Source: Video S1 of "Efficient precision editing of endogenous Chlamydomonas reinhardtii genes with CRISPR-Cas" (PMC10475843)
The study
The authors work on CRISPR-Cas9 knock-in editing of the single-celled green alga Chlamydomonas reinhardtii. They electroporate wall-stripped cells with Cas9 ribonucleoprotein and a linear donor DNA, aiming to add tags to genes at their natural position in the genome.

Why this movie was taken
It belongs to a proof-of-principle test in which the green fluorescent protein mNeonGreen was to be fused, through a short linker, to the C-terminal end of FMG1-B, the flagellar major glycoprotein (a flagellar coat protein). Live cells of the FMG1B-mNeonGreen line are filmed by wide-field fluorescence timelapse. Green is the mNeonGreen channel; Chlamydomonas also has its own background autofluorescence. There is no second marker and no control strain in the frames seen. The file has at least two views at different magnification, not side by side: an early one with a 50 µm scale bar and a later one with a 20 µm scale bar. A clock in seconds is printed at lower left (11.6 s in the first usable frame, 29.8 s in the last); whether it runs continuously between views is not stated.

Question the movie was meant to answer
Where is green fluorescence seen in living cells of this line, and how do the cells behave while being filmed?

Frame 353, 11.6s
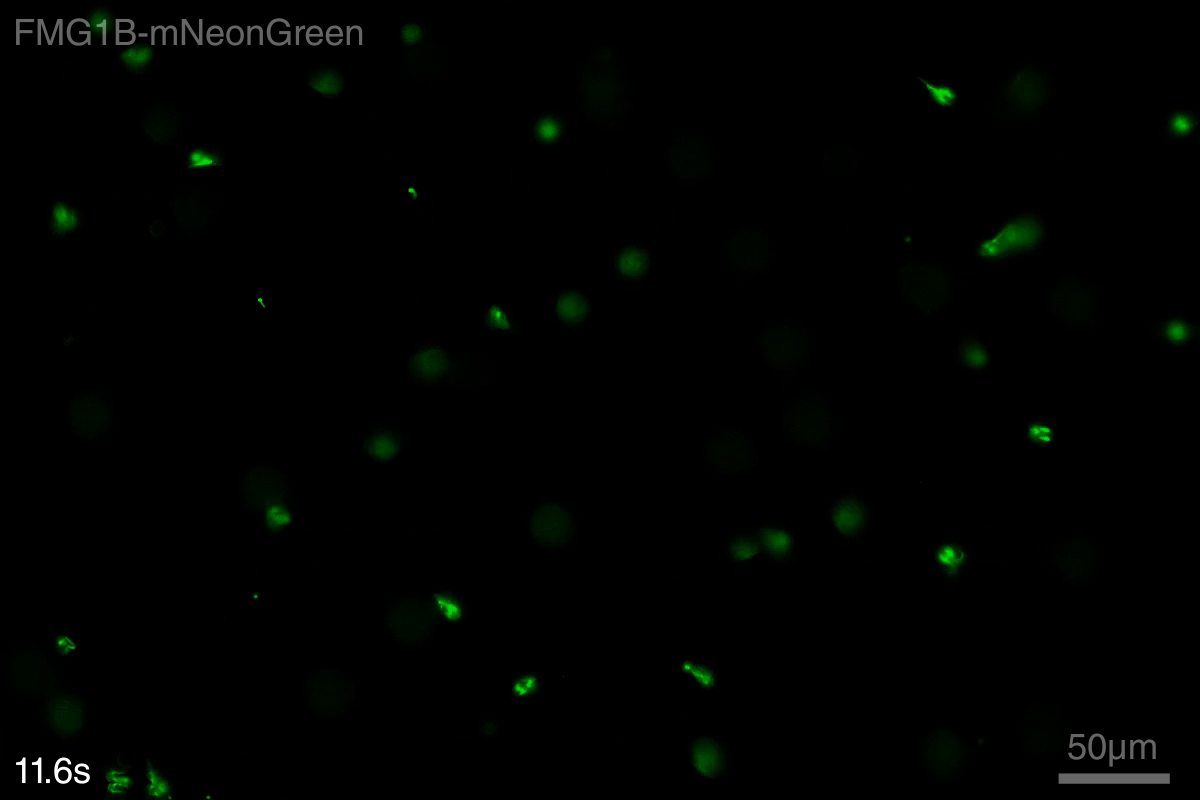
Each Chlamydomonas cell is about 10 µm across and normally carries two flagella of similar length at its front end, which swim it by a breaststroke at roughly 50 beats per second. From other work, FMG1-B is the main glycoprotein of the flagellar coat. It spans the membrane and can be carried by intraflagellar transport, so it was long thought to grip surfaces for gliding (PMC3679542). Cells lacking both FMG1 isoforms nevertheless glide and stick more tightly, so it may moderate adhesion rather than provide it (PMC12021028). Its short C-terminal tail faces the cytoplasm, so a correctly fused mNeonGreen should sit just inside the flagellar membrane, made at levels set by the gene's own promoter.

The cells are already swimming: over the 11.6 s up to this moment, those that can be followed travel at a median of about 84 µm/s. In-focus cells show intense strands and loops against a dimmer body, and one extends a pointed process about a cell length long. In moving cells this point almost always faces forward, where the flagella are, so it is probably the flagellar pair seen edge-on. Diffuse discs are largely out-of-focus cells; body glow could be autofluorescence or FMG1-B still in the secretory pathway, and no control strain separates these. A few tiny comma-shaped pieces may be shed flagella or debris.

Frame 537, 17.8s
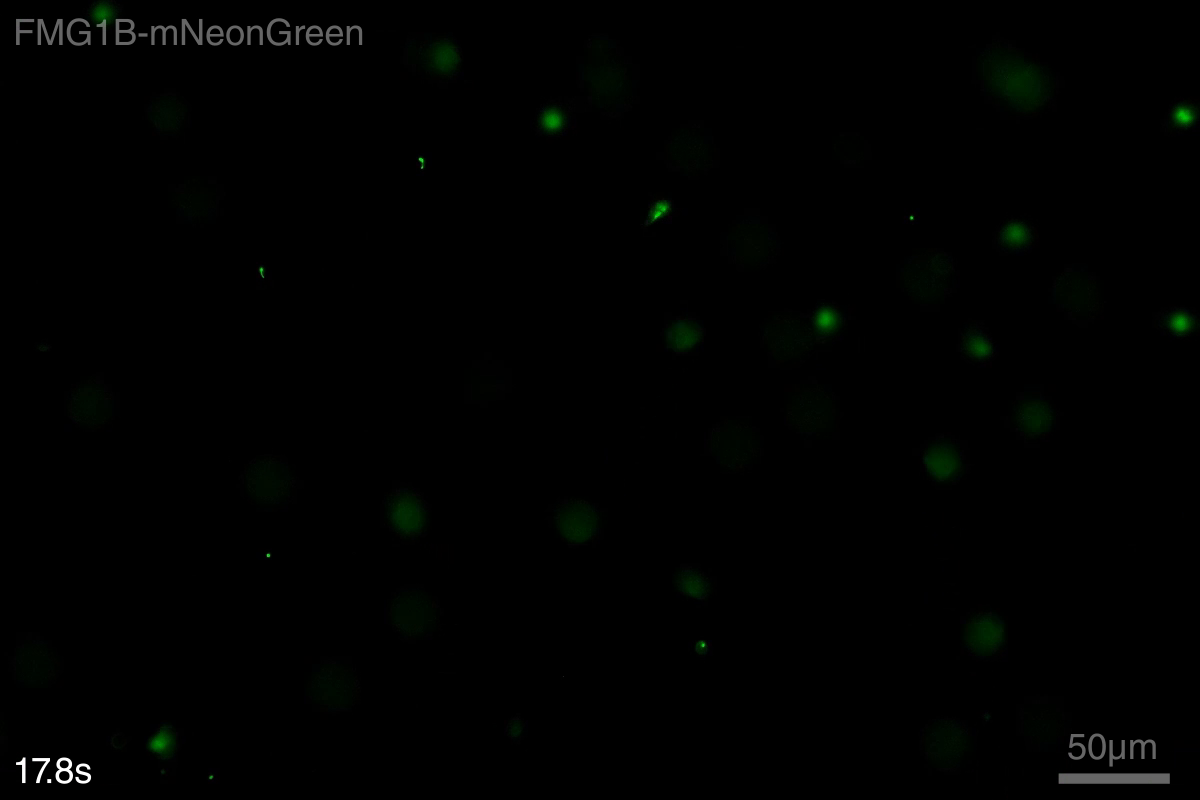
The bright, strand-bearing cells are swimming with their flagella in front. Followed from one tenth of a second to the next, they travel at a median of about 80 µm/s, within the usual range for this alga, and their tapered end points along the direction of travel. Position at the leading pole identifies the strands as the labelled flagella, held or beating ahead of the cell, rather than structures in the body.

Single swimmers alternate between a two-sided fan and a narrow forward spike, often within 0.2–0.3 s. This fits the rolling of the cell about its long axis at 1–2 turns per second known from other work (PMC7617974), which shows the plane of the flagella face-on, then edge-on. The same cells also blur into plain discs and sharpen again within about a second as they cross the focal plane, so many discs are swimmers above or below focus.

Another group of faint discs and a few brighter round cells barely shifts and is not swimming. The comma-shaped fragments drift together about 10–15 µm, which suits flow carrying detached flagella or debris. Fewer strand-bearing cells are in focus now than at 11.6 s; the stationary cells stay similarly bright, so swimmers have left the focal plane or field rather than lost mNeonGreen.

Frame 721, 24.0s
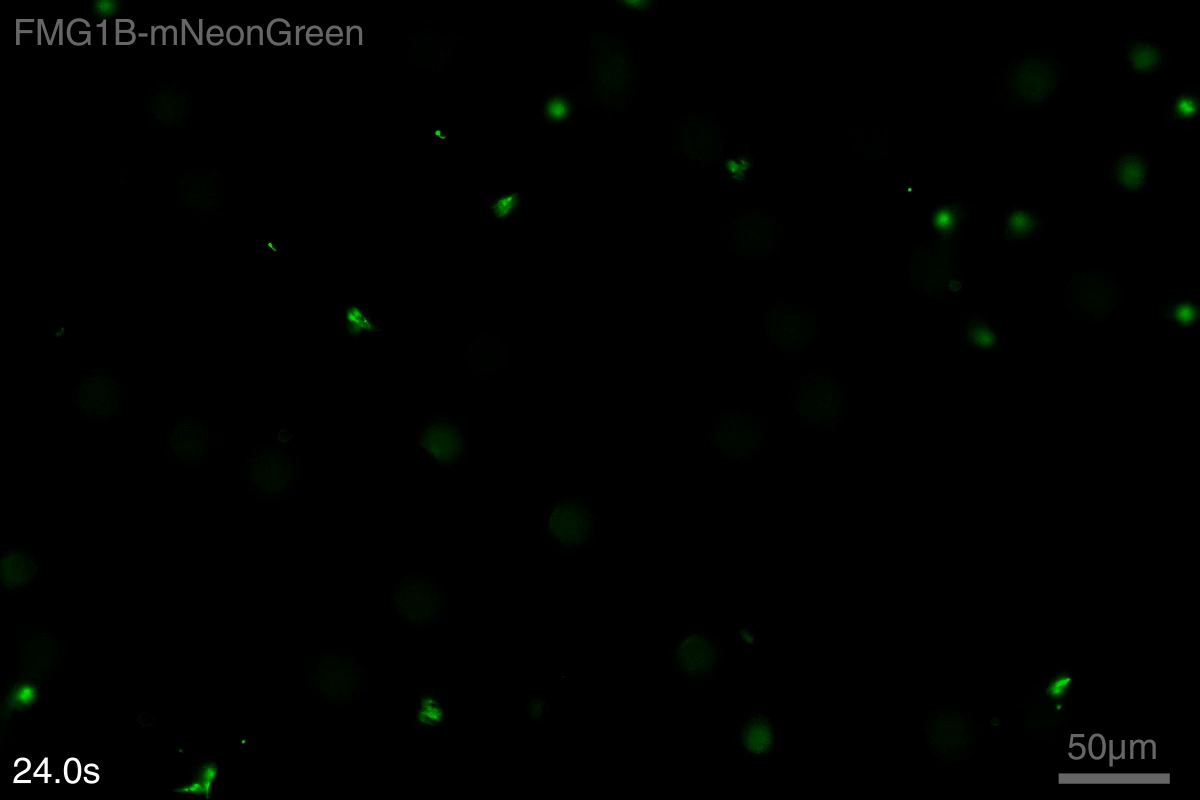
The labelled cells keep swimming at an unchanged pace, with a median of about 78 µm/s against 81 µm/s in the previous six seconds. Around seven strand-bearing cells are now in focus, against one or two clear ones at 17.8 s. Their number rose and fell along the way, so the earlier scarcity was probably swimmers passing through a thin focal plane; a lasting light response or loss of mNeonGreen now looks less likely.

Fans of bright streaks still alternate with forward-pointing spikes in the same swimmer. One cell passes from spike to fan and back to spike in about 0.4 s, as a pair of beating flagella would appear when the cell rolls half a turn.

Most diffuse round cells shift together by only about 5 µm, as expected from slow drift. One bright round cell moves about 30 µm in uneven steps over four seconds, so not all round cells are stationary. The comma-shaped pieces drift about 13–15 µm and turn as they go: passive tumbling, not propulsion.

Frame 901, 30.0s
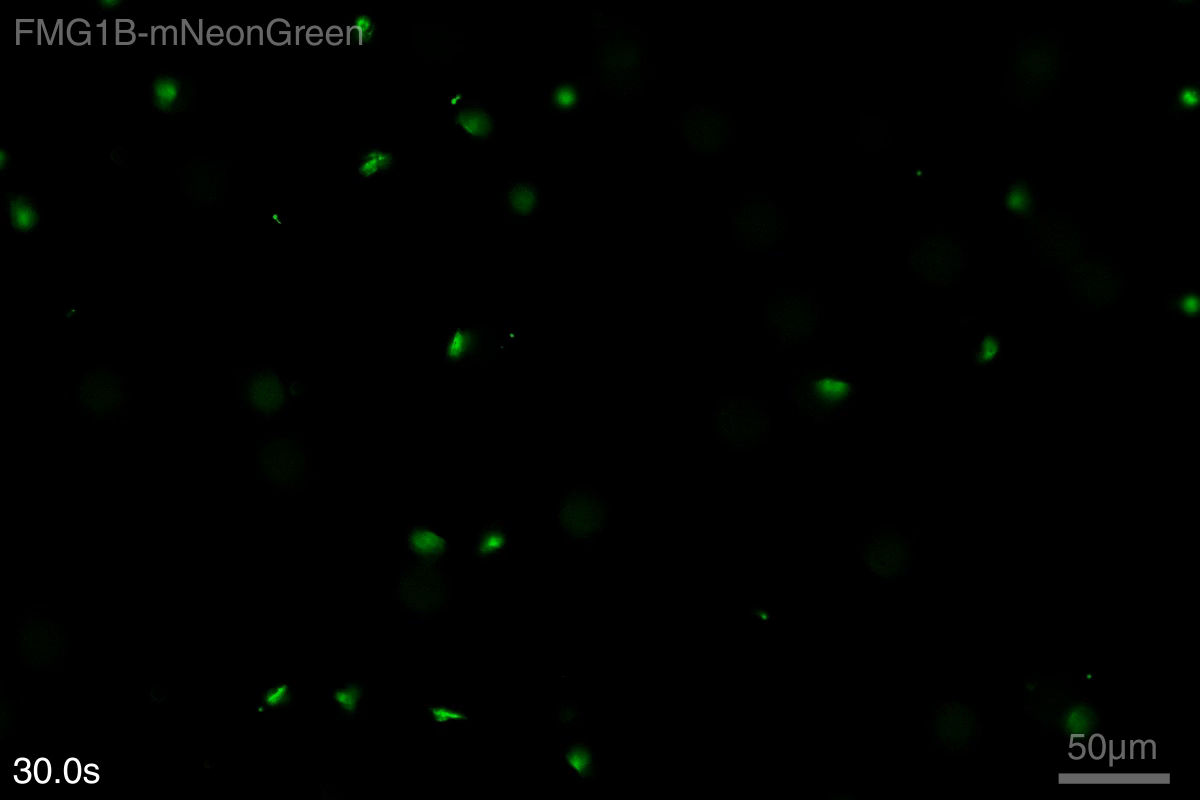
The population keeps swimming through the filmed plane, with a median speed of about 81 µm/s and so no slowing after six more seconds of illumination. Tapered cells still travel with the pointed, flagellar end in front. Swimmers blur into moderately bright discs and sharpen again as they move out of and into focus, which separates these discs from the faint ones that stay put.

Not every round cell is passive. One on the right shifts back and forth by about 10–20 µm without leaving, as a cell held by a flagellum or the surface but still beating might do, while a bright neighbour departs. The faintest discs drift only about 5 µm, and the fragments roughly 10–17 µm in a similar direction, consistent with flow.

The two bright cells at the right edge hold their intensity, giving no evidence of strong bleaching. FMG1-B-mNeonGreen therefore accompanies vigorous motility, and the leading position of the strands places much of the bright signal in the flagella; what this magnification cannot show is its distribution along each flagellum.

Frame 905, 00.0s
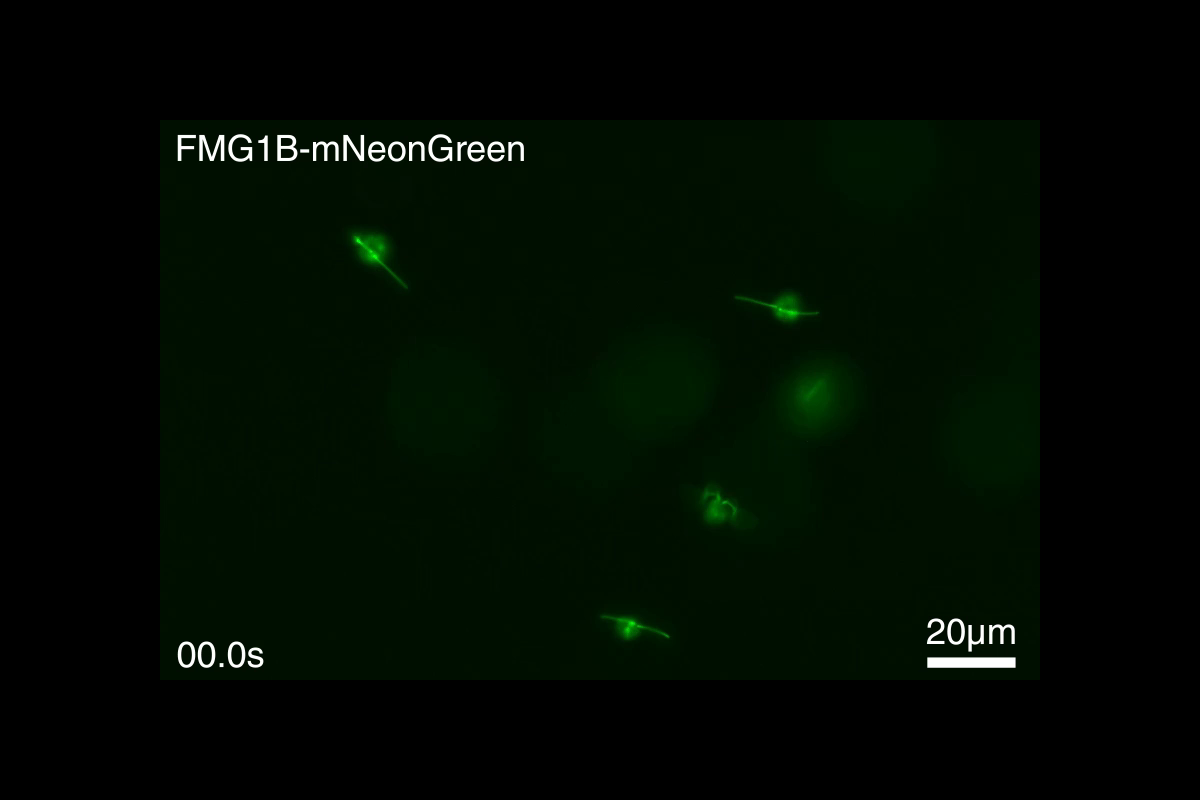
In this separate, higher-magnification recording, with its clock restarted at zero, at least three cells hold two labelled flagella out on opposite sides of the body, forming nearly straight lines about 16–20 µm end to end. FMG1-B-mNeonGreen extends along the full visible length of both flagella, as expected for a protein of the flagellar membrane, although this resolution cannot separate membrane from axoneme. An FMG1B-mNeonGreen knock-in imaged elsewhere also labels the ciliary membrane (PMC12021028).

The spread posture is typical of cells adhering to glass by their flagella, ready to glide. FMG1-B lies at that contact, but whether it supplies the grip is disputed: cells lacking both FMG1 isoforms still adhere and glide (PMC12021028). One frame cannot show gliding. Another cell has curved flagella looped near its body, probably bending or beating.

Bright spots occur near the flagellar bases and at one tip, possibly local accumulations or a flagellum folded or tilted so that its signal overlaps. The dimmer bodies also glow, probably from autofluorescence, newly made FMG1-B in the secretory pathway, or both.

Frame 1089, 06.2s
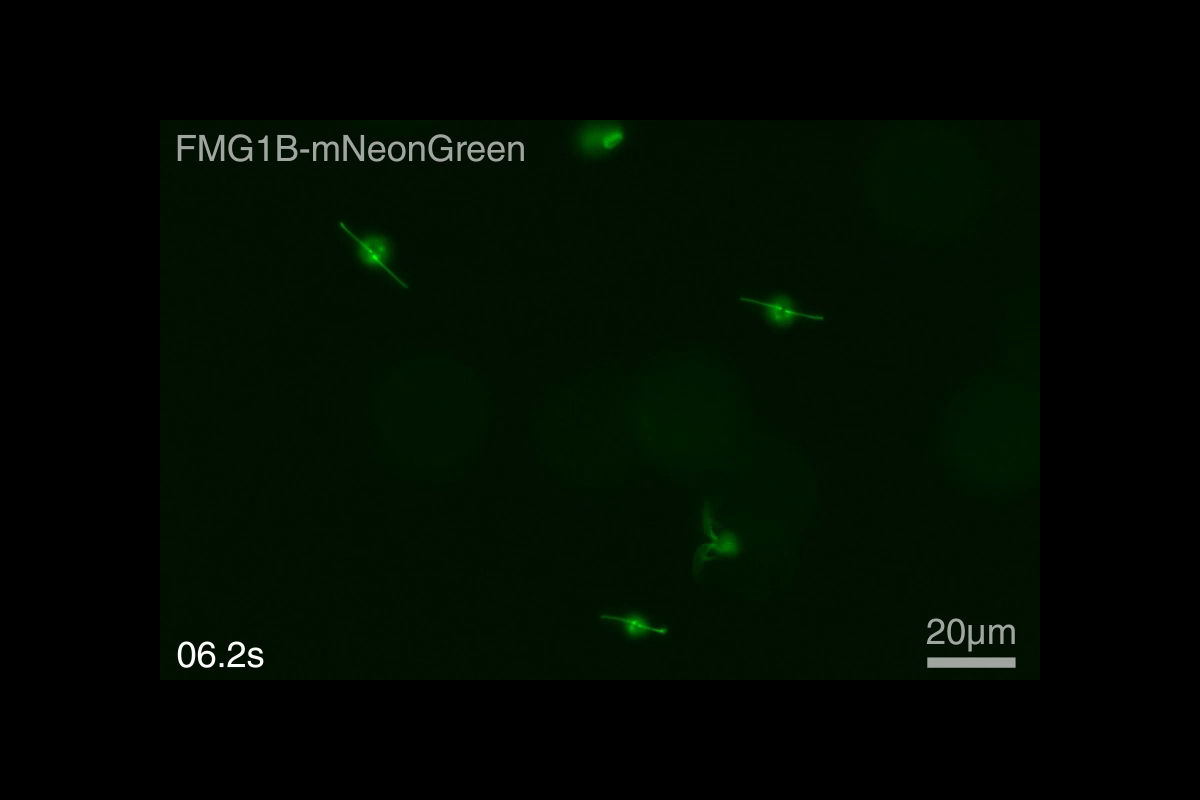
The labelled flagella are serving two behaviours side by side: holding cells to a surface and driving swimming. Surface holding is uneven between a cell's two flagella. On the upper-left cell, one flagellum stays flat and fixed to within a fraction of a micrometre, while the other repeatedly folds back or lifts into a bright spot and straightens again, at least six times in 6 s, mostly for 0.1–0.5 s. These flips change its visible span between about 18 and 22 µm far faster than growth could, so one flagellum probably keeps detaching and reattaching while the other holds the cell. The other two spread cells flick a flagellum more rarely.

The right-hand cell also creeps about 1–1.5 µm along its flagellar axis toward one tip, its trailing flagellum and base moving together at roughly 0.2 µm/s. That could be slow gliding or slipping; the upper-left cell's fixed flagellum does not move, so it is not stage drift. Typical gliding is faster, about 0.9–1.5 µm/s (PMC3679542).

The curved-flagella cell is beating: its paired flagella blur into fans on both sides. It circles clockwise, flagella leading, at a radius of about 4.6 µm, a period of about 4 s and a speed near 7 µm/s. Unequal thrust or surface confinement could curve its path. Defocused swimmers pass by, and the anchored flagella remain bright.

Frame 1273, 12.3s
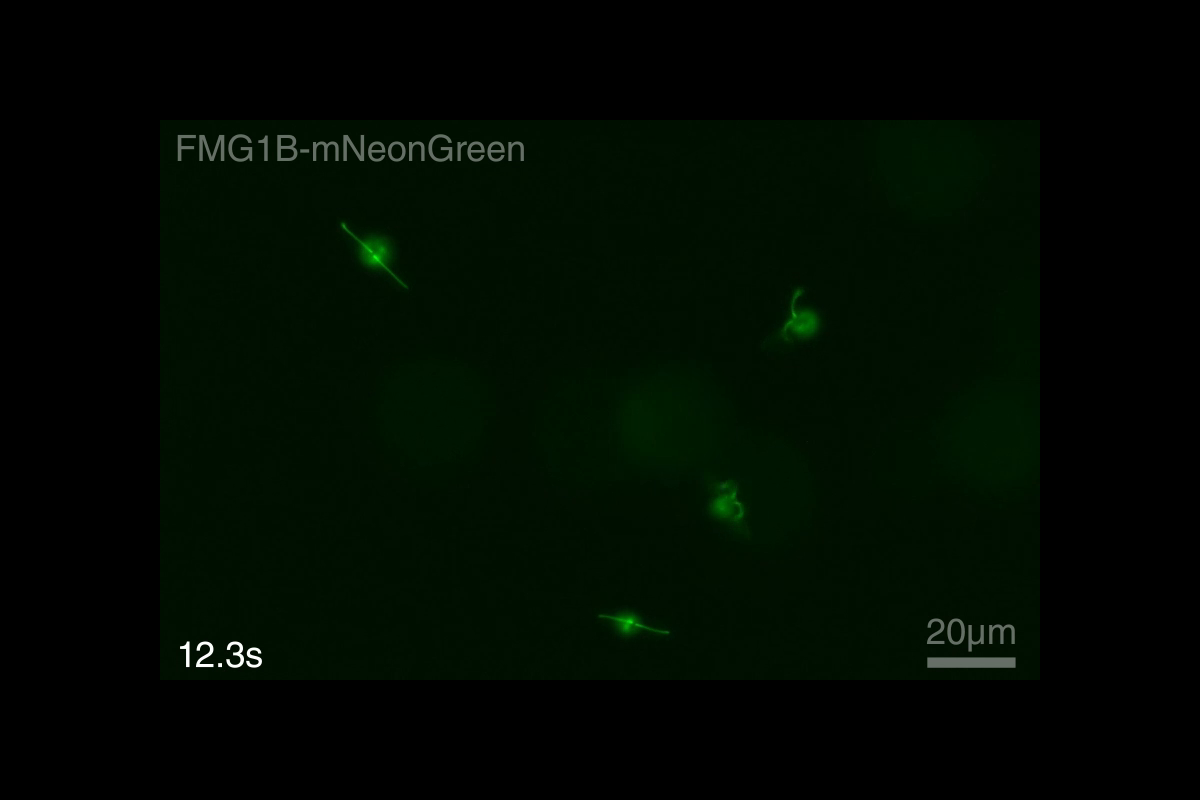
One surface-held cell gives up the spread posture and starts beating, so the spread state is reversible within seconds. The right-hand cell first folds one flagellum off its axis several times, at about 6.3, 7.0 and 7.3 s, then bends both away from the body's sides and by 7.9 s carries them as a V from one end. It then turns clockwise, about 290° between 8 and 12 s, its body staying on a circle of about 3 µm radius. One flagellum stays fairly sharp and leads the turn, while the other blurs into a fan behind it, so one probably does most of the beating. Unequal thrust would explain the turning. Residual surface contact may help hold the cell in place but is not needed: cells with a single flagellum rotate continuously even in chambers treated to prevent adhesion (PMC12053360).

Lifting one flagellum does not by itself free a cell. The upper-left cell has one flagellum folded back for about 40% of this interval, sometimes for a second at a time, yet its other flagellum holds it in place. Blue light promotes flagellar adhesion in other work (PMC7759384), yet the right-hand cell released under continued excitation; the trigger is unclear.

The earlier circling cell keeps turning clockwise with a period of about 4 s. The lower cell remains spread, and FMG1-B-mNeonGreen still marks the flagella in every state.

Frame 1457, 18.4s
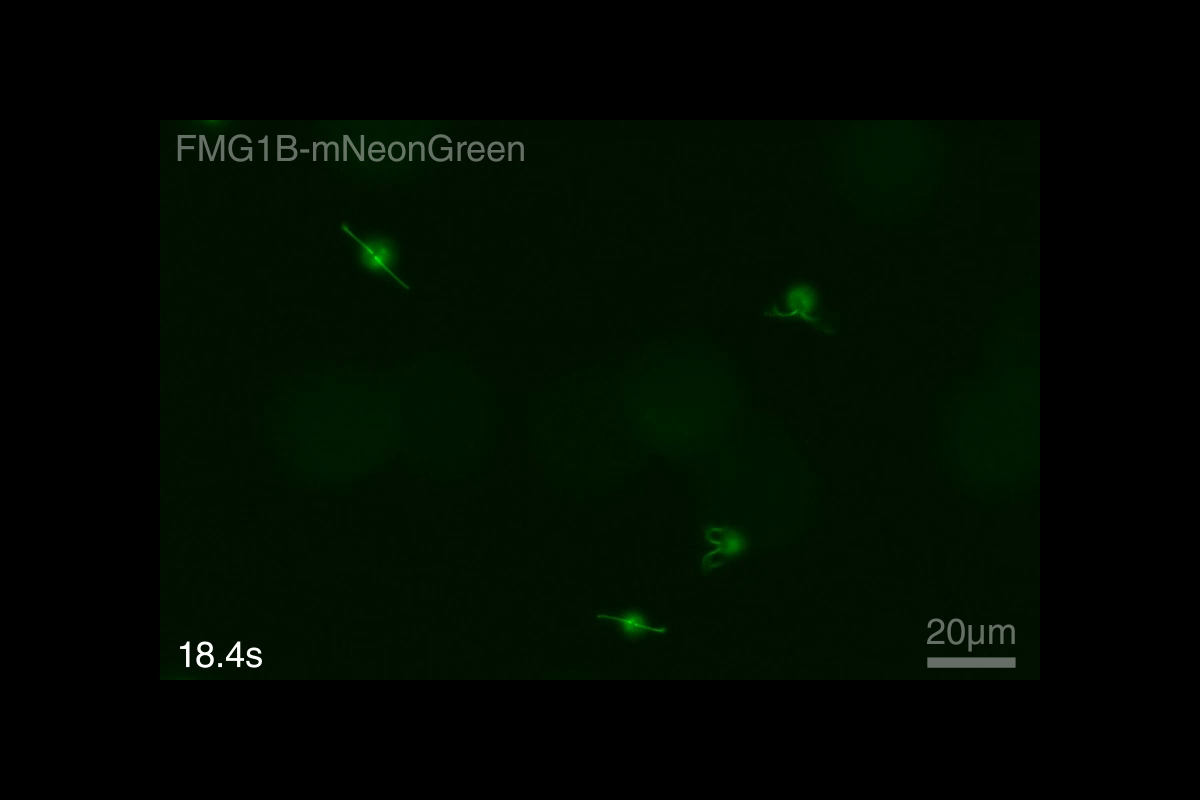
Two cells now keep turning for the whole interval, but in different ways. The long-circling cell points its flagella along its path, so it is rowing itself around. It returns to nearly the same position and heading about every 4 s, on a circle of radius about 4.6 µm, with both flagella in paired curved loops. That is only about 7 µm/s, a tenth of the free-swimming speed in the wide view, so surface drag or contact probably restrains it.

The recently released cell turns clockwise about every 3.5 s with its flagella pointing inward, so its body swings round a point near the flagellar bases at a radius of about 3.3 µm. Its sharper flagellum sweeps round with the body rather than keeping its tip in one place, so a tip held on the glass is not what it turns on. Unequal thrust can spin a cell on the spot; a contact near the flagellar bases could also hold it, and the images do not separate these. It has left the spread posture but has not swum away.

The other two cells remain spread without sustained gliding. On the upper-left cell one flagellum still folds back and straightens, near 14, 16 and 17 s, while its partner stays fixed. FMG1-B-mNeonGreen still marks the flagella in all four cells, with no obvious bleaching.

